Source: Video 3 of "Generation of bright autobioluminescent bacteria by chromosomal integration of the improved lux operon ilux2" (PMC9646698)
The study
The author mutates the bacterial lux genes, which let cells make light without added substrate, inserts the resulting operon (ilux2) into the E. coli chromosome, and tests the strain as a reporter for imaging bacteria, including on food.

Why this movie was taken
It is one of five movies of the same strain on different foods; file order and caption list point to the mashed potato sample. A 6 cm dish of mashed potatoes (boiled potatoes and water) was inoculated with E. coli Top10 carrying chromosomal ilux2 (5∙10^5 cfu in the movie legend; about 5∙10^6 in the methods) and covered with a lid. No antibiotic selection is needed. The single panel shows bioluminescence only, in false colour (brighter means more light), scaled to the minimum and maximum of the series; only living, metabolically active cells emit light. Room temperature, Amersham Imager 600 RGB, 5 s exposure, one image per hour for 48 h. Clock in hours; the first usable frame reads 07:00. Scale bar 1 cm.

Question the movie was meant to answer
How do the intensity and spatial distribution of bacterial light on this food change, if at all, over two days?

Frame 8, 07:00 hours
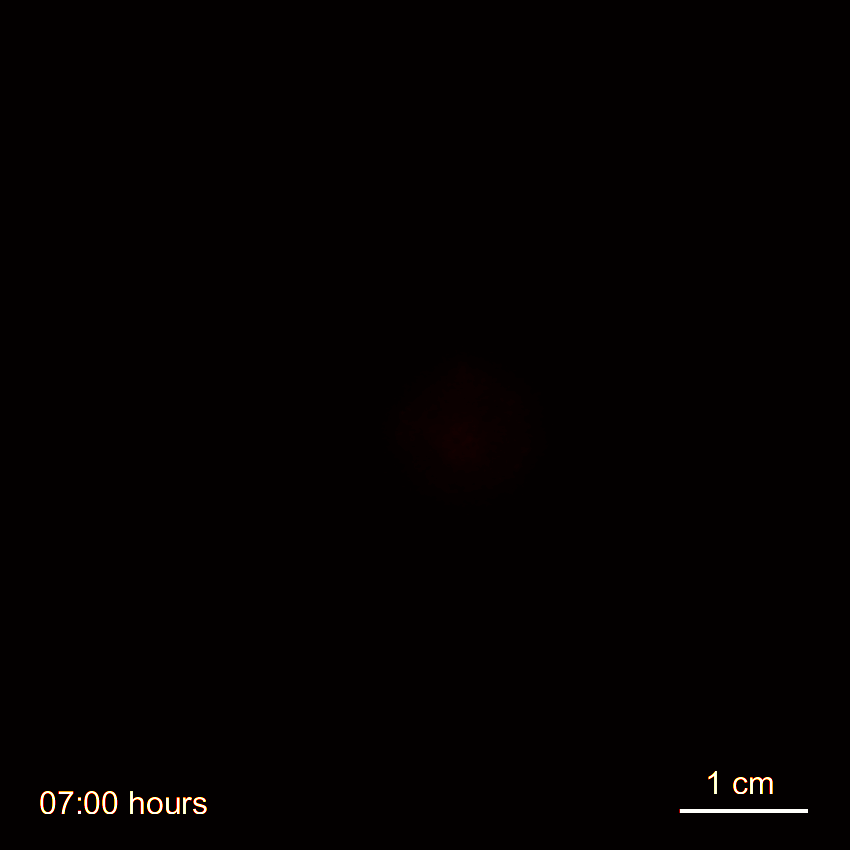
The system is a population of E. coli Top10 living on cooked potato and making its own light. Each cell carries ilux2 in its chromosome, so daughters inherit the reporter without selection. In lux systems generally, luciferase oxidises reduced flavin and a long-chain aldehyde with O2, emitting light. A fatty acid reductase complex remakes the aldehyde using ATP and NADPH, and cellular reductases resupply the flavin (PMC5619816). Light therefore reports cell number multiplied by metabolic activity and oxygen supply, not cell number alone. The potato offers water, some free sugars and amino acids; its starch is largely unusable to E. coli. The experiment asks whether the bacteria multiply, spread or fade here over two days at room temperature.

At 7 h the bacteria are alive and metabolically active but emit only about 1% of the light the whole patch later reaches. Their glow is below detection until 2 h, first registers at the centre at 3 h, fills the patch by 4 to 5 h and rises several-fold by 7 h, so they are already dividing, making more light per cell as they leave lag phase, or both. They occupy one patch about 1.2 cm across at its widest, probably the footprint of the inoculation drop, with no detectable emission elsewhere. The centre emits most, and the rest is patchy with an irregular edge, probably because liquid pooled and soaked unevenly into the mash.

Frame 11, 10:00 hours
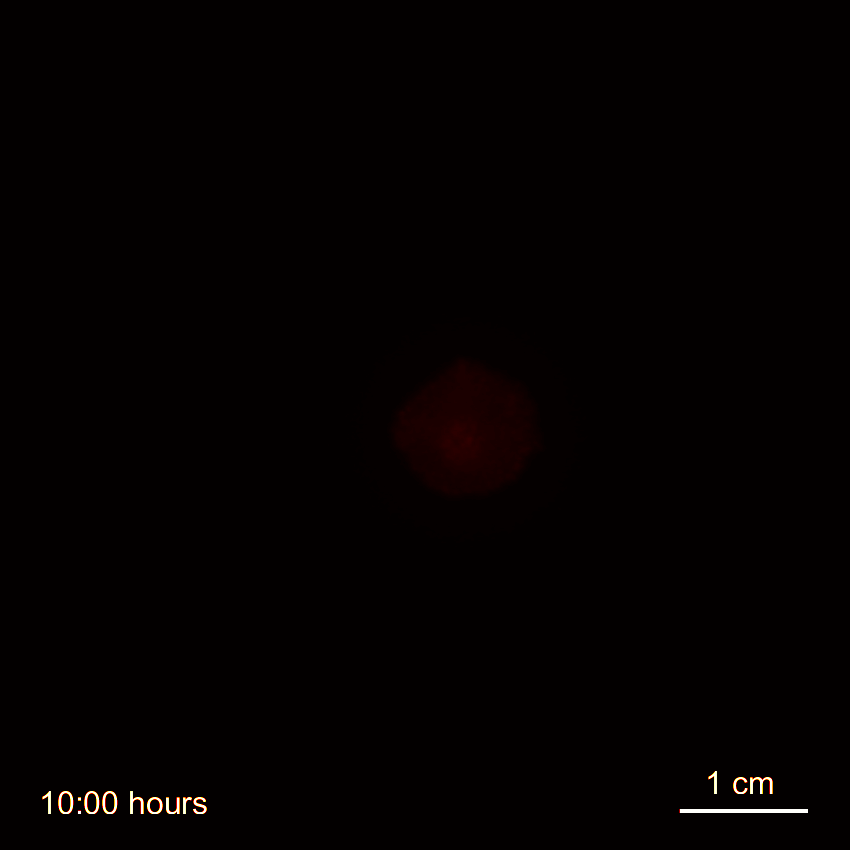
The bacteria are now raising their light output steadily, most simply because they are dividing in place on the potato. Emission climbs every hour, reaching about 2.7-fold at the centre and roughly 3.5-fold in the outer patch over 3 h. If light per cell were constant, that would imply a doubling time of roughly 1.5 to 2 h, plausible for E. coli at room temperature, though the signal is still so weak that the figure is approximate. Higher luciferase content, or more flavin and aldehyde per cell as they leave lag phase, could contribute; light alone cannot separate these.

The colonised area hardly changes: its pointed, irregular outline stays fixed, so the population is becoming denser rather than spreading, probably because the mash restricts movement. The smooth, widening halo is probably scattered light rather than migrating cells. The margin gaining on the centre may mean sparser cells there face less competition for oxygen and sugars.

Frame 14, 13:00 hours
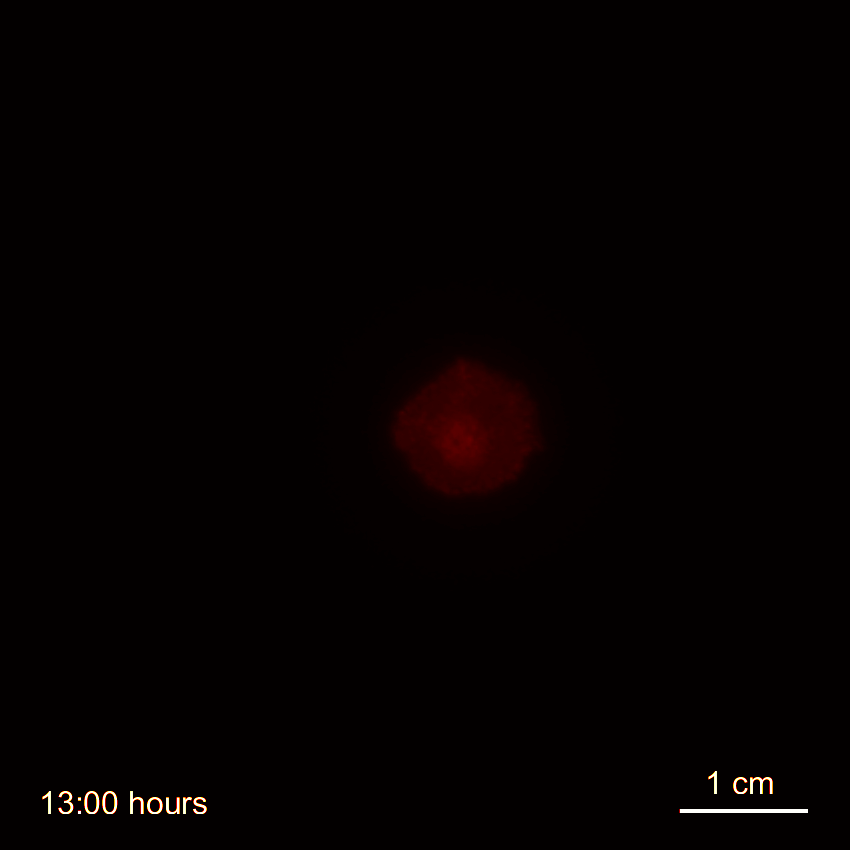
The bacteria are still increasing their light output within the same footprint, so growth in place remains the simplest explanation. Over these 3 h emission rises about 2.3-fold across the patch, somewhat more slowly than before. If light per cell were constant, that would mean a doubling time near 2.5 h. A sustained rise fits continued division better than a one-time recovery of light per cell after lag, though both may contribute; the faster gain before 10 h may have included some of that recovery. Sugars, amino acids and oxygen are evidently not yet limiting enough to stop the increase.

The centre and the margin now gain equally, so the margin's earlier lead has gone and the idea that crowding holds the centre back finds no support here. A dim spot under 1 mm across sits within the bright centre; it is probably a dent or a poorly colonised bit of potato, though local oxygen shortage is possible. The pointed outline has not moved, so there is still no sign of outward spread.

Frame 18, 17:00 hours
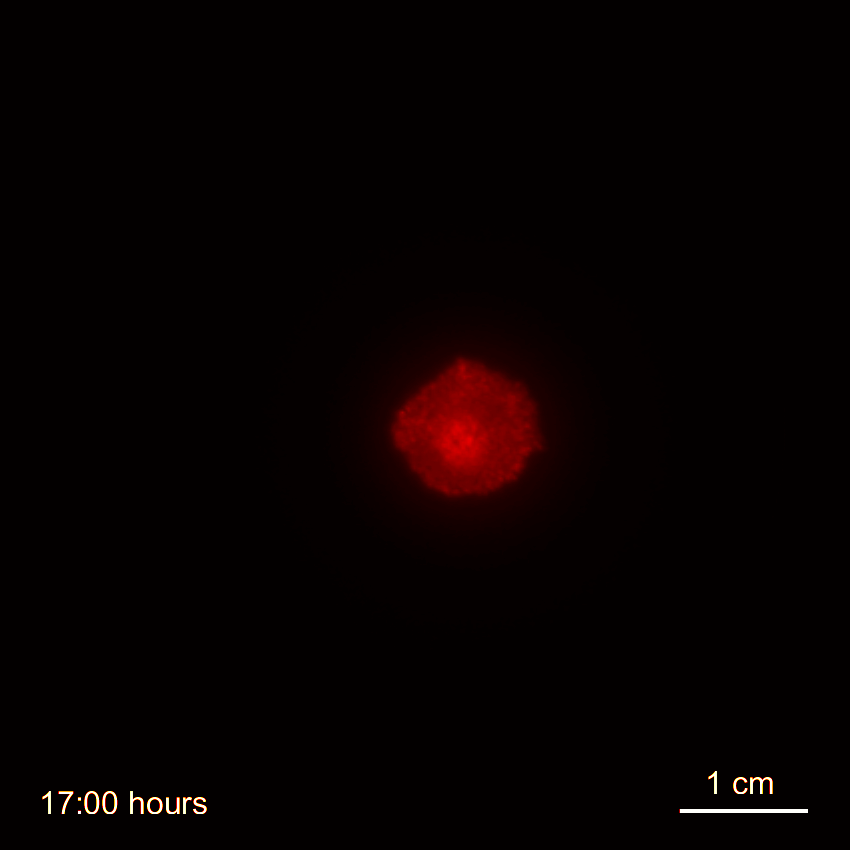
The bacteria are still raising their light output within the original footprint, so the population is probably still dividing where it was deposited. Emission climbs every hour, ending about 2.4-fold higher at the centre and 2.6-fold higher at the margin. If light per cell stayed constant, that would mean a doubling time near 3 h. The hourly gain slips from about 30% to a little under 25%, so the increase is beginning to slow, by slower division or less light per cell. The cells evidently still have enough oxygen and reducing power to support luciferase.

The patch now resolves into bright grains about half a millimetre across, clearest near the margin. They hold their positions while brightening, as expected if cells are trapped and grow locally, probably as clusters of microcolonies or in surface pockets of potato. The central dim spot stays about 15% below its surroundings while everything around it brightens, which fits a surface dent or gap and gives no sign of worsening oxygen shortage there. The outline remains fixed, and the wider glow again fits scatter from a brighter source rather than spread.

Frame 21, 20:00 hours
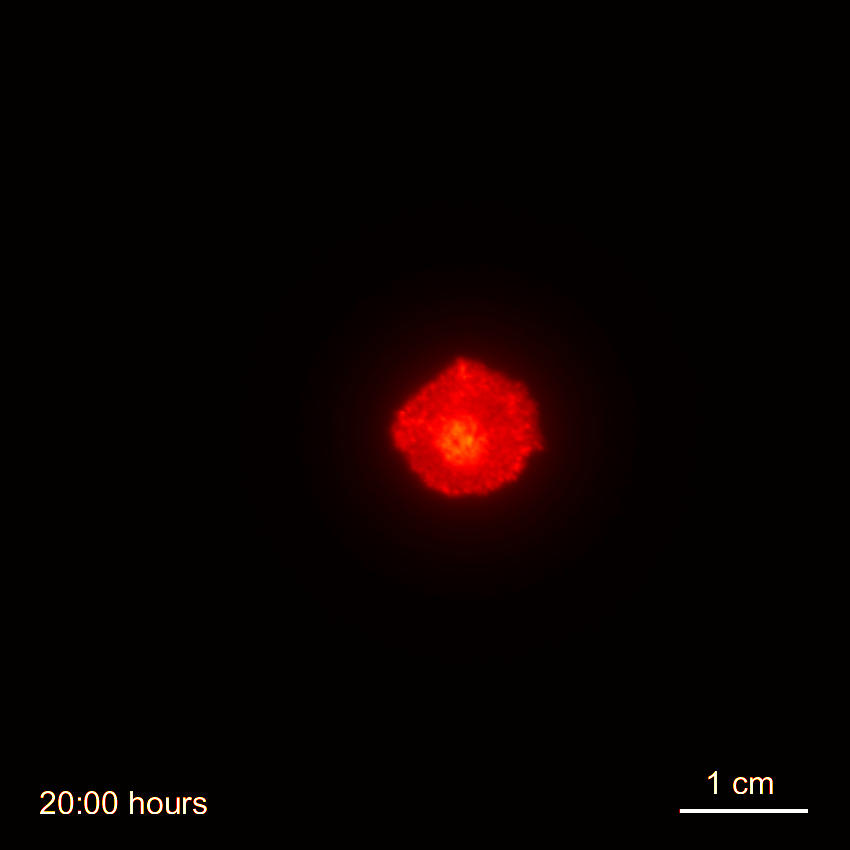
The bacteria keep gaining light within the fixed footprint, but more slowly than at first. Emission rises every hour and ends about 1.7-fold higher at the centre and nearly 1.9-fold higher at the margin, equivalent to doubling times of about 3.9 and 3.4 h if light per cell were constant. Early depletion of free sugars, acidification or tighter oxygen supply could each slow division or dim each cell; light alone cannot say which.

The margin is now gaining on the centre, and along about a third of the edge its grains outshine the zone between rim and centre. Cells there may draw nutrients from uncolonised potato just outside, although a drying drop could also have left more cells at its edge. Despite that possible supply, the outline does not advance, so the cells still show no spread.

The central dim spot stays in place with nearly unchanged contrast as its surroundings brighten, which favours a surface gap or dent, but local oxygen shortage remains possible.

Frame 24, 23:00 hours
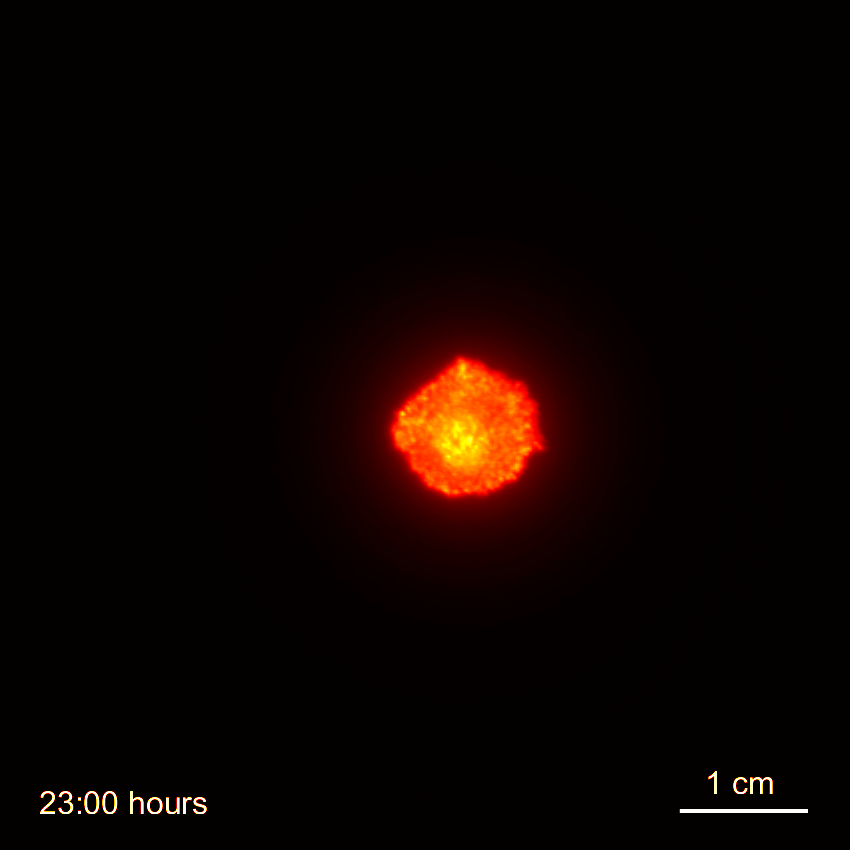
The bacteria are still gaining light, but the rise is slowing, and most of all at the centre, so the densest part of the population is probably leaving its fastest growth first. Emission ends about 1.5-fold higher at the centre and 1.7-fold higher near the margin, equivalent to doubling times of roughly 5.5 and 4 h if light per cell were constant. In the last hour the centre gains only 8% while the margin gains 17%. This is expected when sugar or oxygen supply, rather than cell number, begins to set the pace where cells are most crowded. Acidification from fermented sugars could do the same, and so could dimming of each cell while division continues.

The margin's lead in growth of light is therefore widening, which supports better supply at the edge; uneven initial seeding could explain bright rim grains but not their faster gain. The dim central spot persists while its surroundings brighten, with no sign of expanding oxygen shortage. Cells remain confined to the original outline, and most grains keep their positions.

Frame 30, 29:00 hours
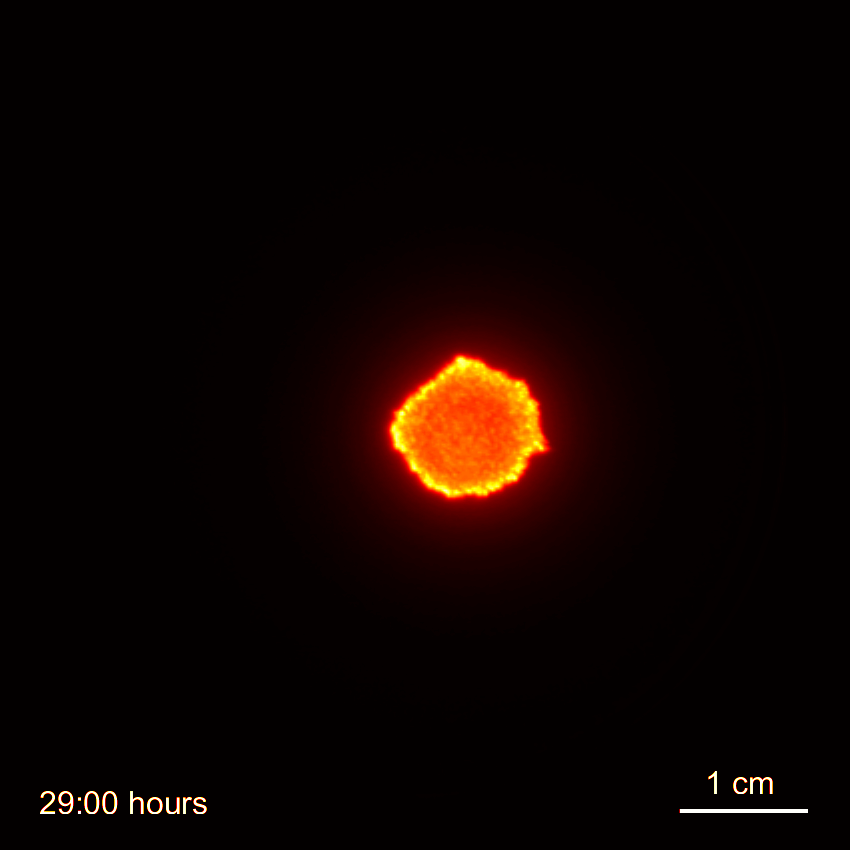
The bacteria have split into two physiological states: interior cells are losing light output while those in a rim roughly 1 mm wide keep theirs high. The centre peaks around 24 h and then dims, the surrounding zone follows at about 25 to 26 h, and the rim brightens until about 27 h before nearly levelling off, with its outermost cells still gaining. By 29 h the former bright centre emits about a quarter less than at 23 h.

The densest cells probably exhausted local sugars or amino acids first, cutting the supply of reduced flavin, ATP and NADPH. Rim cells can draw nutrients from uncolonised potato and lose acids into it; diffusion over hours could sustain a band this wide. Oxygen shortage may add to the dimming: E. coli colonies on agar become mostly anoxic inside at around 24 h (PMC8579308). Yet air reaches the whole surface here, so oxygen alone explains a ring less well. The reversal strengthens the rim-advantage idea, since uneven seeding cannot produce it.

Interior cells still glow, so they remain metabolically active; dimming need not mean death. The margin has begun to creep outward, by about 0.1 mm all round and 0.3 mm at the pointed projection, so edge cells are probably growing slowly onto fresh potato. The ring is much wider than that advance and lies mostly on ground already occupied, so it is not simply an expanding front.

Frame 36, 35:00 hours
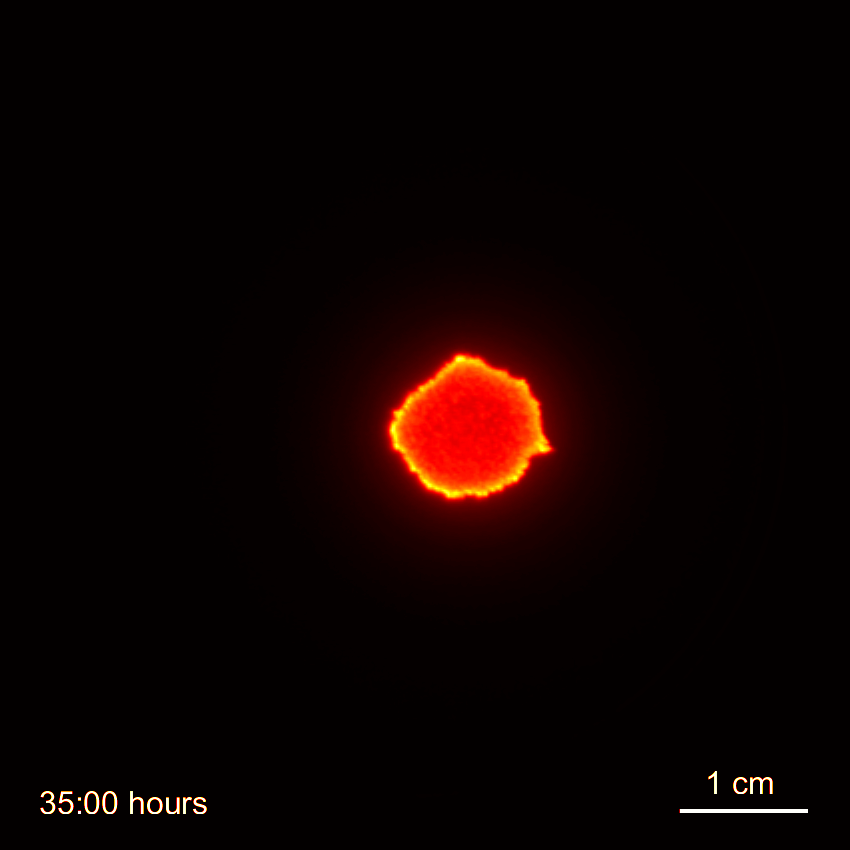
The interior bacteria keep losing light output while those at the outermost edge stay bright, so the active zone is retreating toward uncolonised potato. Interior emission falls gradually every hour, by roughly a quarter to 30% over 6 h. The band at the edge stays nearly 1 mm wide overall, but its brightest part narrows to under half a millimetre because cells on its inner side dim by about a fifth while the outermost hold their level. Nutrients diffusing in from outside are probably used by the outermost cells before reaching those behind them; accumulated acids could reinforce the pattern. The slow, even decline fits starving cells making less reduced flavin and aldehyde rather than abrupt mass death, though gradual loss of viability is possible.

The pointed projection on one side lengthens by another 0.3 mm, and the rest of the margin advances by about 0.1 mm, close to 20 micrometres per hour. Edge cells are probably still growing outward, fastest along a local surface path at the projection, where liquid may also carry them. Scattered light alone should not extend the edge while total emission falls.

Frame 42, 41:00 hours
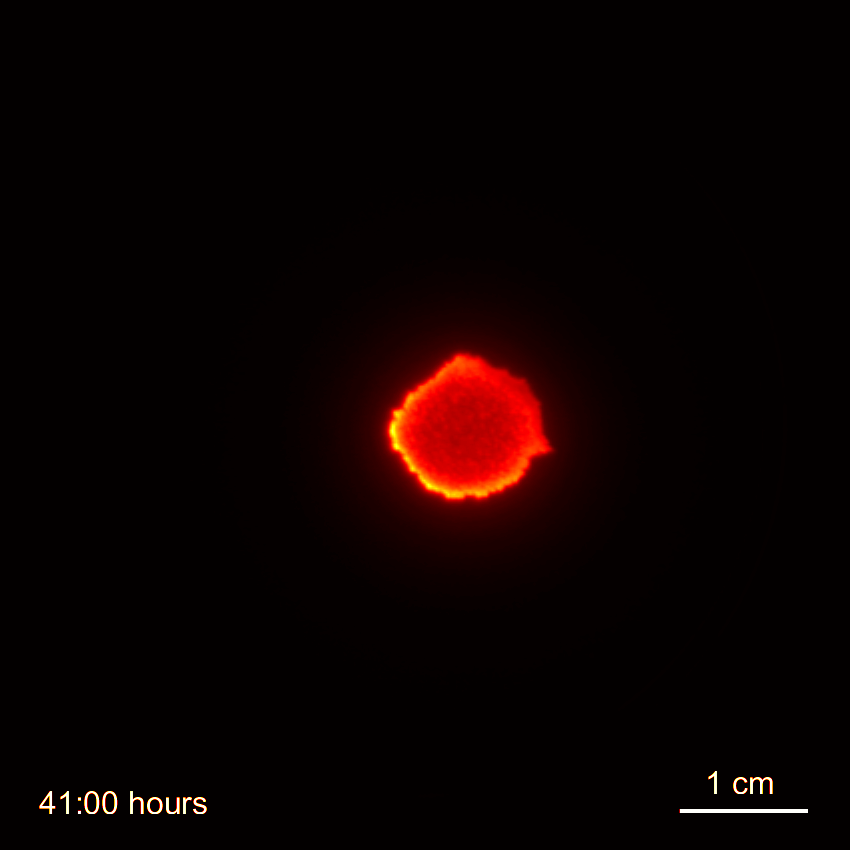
The bacteria at the edge no longer behave alike: those on one flank are rapidly losing light, while those on the opposite flank dip by about a tenth and then recover. The fading begins along the flank above the pointed projection at about 38 h, then spreads along the rim to the top corner and the projection. By 41 h that arc is barely brighter than the cells behind it. Between 39 and 41 h the opposite rim brightens again by 10 to 15%, back to its level at 35 to 37 h. Interior cells lose another 15 to 25% over 6 h, but their decline flattens by 40 to 41 h.

Evenly distributed nutrients diffusing in from all sides would not predict this asymmetry, so my rim-supply explanation is incomplete. Something local probably reached the failing flank: exhausted sugars, drying, acid, or perhaps non-luminous microbes that survived boiling or arrived later and now compete for oxygen and nutrients. The recovery elsewhere may mean that the remaining active cells gained oxygen or nutrients as their neighbours stopped consuming them, but this is a guess. Emission alone cannot identify the cause or show whether the failing cells are dying.

The projection and the rest of the margin have nearly stopped advancing by 38 to 40 h, so outward growth ends as the edge begins to fail.

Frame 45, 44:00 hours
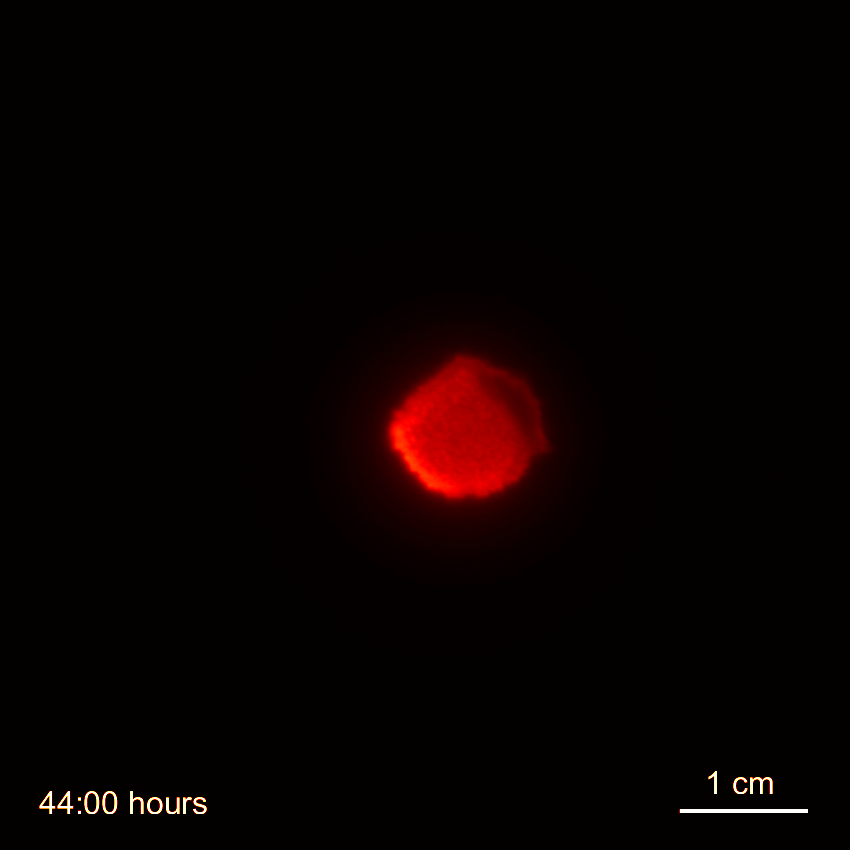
The bacteria that stayed active longest are now shutting down, and the loss is moving inward from the flank that failed first. A band just behind that edge falls below the interior by about 43 h and widens to roughly 2 mm by 44 h, leaving a thin, faintly brighter line of cells at the margin. The opposite rim, still bright at 41 h, also fades, with its largest drop in the last hour, while interior cells dim only slightly.

The one-sided, inward progress suggests something entering from outside, such as acid or oxygen demand from unseen microbes; a millimetre or so per hour is plausible for small molecules diffusing. Local exhaustion in recently very active cells could also explain it. The surviving edge line may have better access to air.

My rim-supply idea no longer explains this stage, since proximity to fresh potato no longer protects these cells. The outline holds, and dimming still cannot distinguish inhibition from death.

